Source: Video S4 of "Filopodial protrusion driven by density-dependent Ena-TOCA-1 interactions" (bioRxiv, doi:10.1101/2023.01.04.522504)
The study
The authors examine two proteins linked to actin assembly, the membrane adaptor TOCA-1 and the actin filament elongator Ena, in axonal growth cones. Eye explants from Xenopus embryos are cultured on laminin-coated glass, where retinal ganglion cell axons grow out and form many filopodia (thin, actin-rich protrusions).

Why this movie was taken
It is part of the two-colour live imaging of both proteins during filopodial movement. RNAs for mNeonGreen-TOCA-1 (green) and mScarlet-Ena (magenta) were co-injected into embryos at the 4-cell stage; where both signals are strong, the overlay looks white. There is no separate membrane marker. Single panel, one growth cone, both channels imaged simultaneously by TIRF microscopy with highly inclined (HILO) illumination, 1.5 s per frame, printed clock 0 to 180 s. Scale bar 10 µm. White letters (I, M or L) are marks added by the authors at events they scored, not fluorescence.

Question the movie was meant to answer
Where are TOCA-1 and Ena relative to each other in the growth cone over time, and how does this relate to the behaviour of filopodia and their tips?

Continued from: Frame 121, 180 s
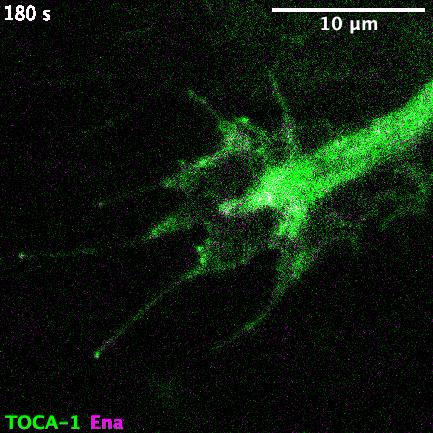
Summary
This growth cone repeatedly rebuilds its edge, forming, merging and shortening filopodia as membrane advances or withdraws between them. TOCA-1 probably links membrane to actin assembly, while Ena probably sustains barbed-end growth; actin itself is unlabelled. At 0-6 s, a patch of both proteins compacts and moves outward as a new filopodium, whose tip becomes Ena-dominated by 15 s. It appears to merge with its neighbour at 21-28 s and the merged tip regains both proteins and extends about 1.8 µm by 36 s, but this filopodium shrinks back to the margin by 67 s. At 67-82 s, spots become a crescent that leads margin advance, then narrows onto an existing filopodium and reaches its tip at about 90 s. That tip, still until then, at once extends steadily, about 1.8 µm by 111 s, stalls as TOCA-1 leaves and retracts by 130 s. The broad front resolves into finger-like lobes by 118 s. After another apparent merger, a tip gaining both proteins advances about 2.3 µm at 132-142 s, and a flank cluster becomes a new filopodium at 142-162 s. By 180 s, several long filopodia surround a brighter central arm.

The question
The movie answers partly. TOCA-1 and Ena meet transiently at the leading edge, at filopodial bases and at tips, and they coincide at all three kinds of event the authors mark: initiation (I, 0-6 s), re-extension after merging (M, 28-36 s, and again unmarked at 132-142 s) and re-extension once lamellipodium catches up (L, 90-111 s). Overlap does not predict growth in general: mixed tips also stall, Ena-dominated tips advance, stall or retreat, and TOCA-1 lines withdrawing margin. This fits earlier work in the same cell type, where Ena at the tip tracked tip movement in only a subset of filopodia (PMC5626553). Recruitment order varies. Causation cannot be judged from one growth cone without perturbation. Ena signal in the axon falls by more than half over the movie while TOCA-1 falls by about 13%, probably through bleaching, so tips that look TOCA-1-rich late on may hold more Ena than they show; defocus or overlapping thick regions can also alter apparent signal.

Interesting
1. A lamellipodial cluster narrows onto an existing filopodium and reaches its tip (75-90 s), and extension starts within a few seconds of contact. Edge assembly may supply tip complexes. The movement and timing are clear, but molecular delivery is not shown. Photoconverting the edge cluster would show whether its molecules reach the tip.

2. TOCA-1 persists on concave, withdrawing or static membrane (15-49 and 118-142 s). It may sense curvature or tension, or wait for other activators. I am confident of the localisation, not the cause. F-BAR mutants, a membrane marker and an actin reporter would help separate these possibilities.

3. A mixed bar moves rearward to the central domain (132-150 s), before a broad arm forms along that shaft by about 169 s. Filopodial actin may guide engorgement, although web collapse could look similar. My confidence is low to moderate. Imaging actin, microtubules and a volume marker, with and without myosin II inhibition, would test this.

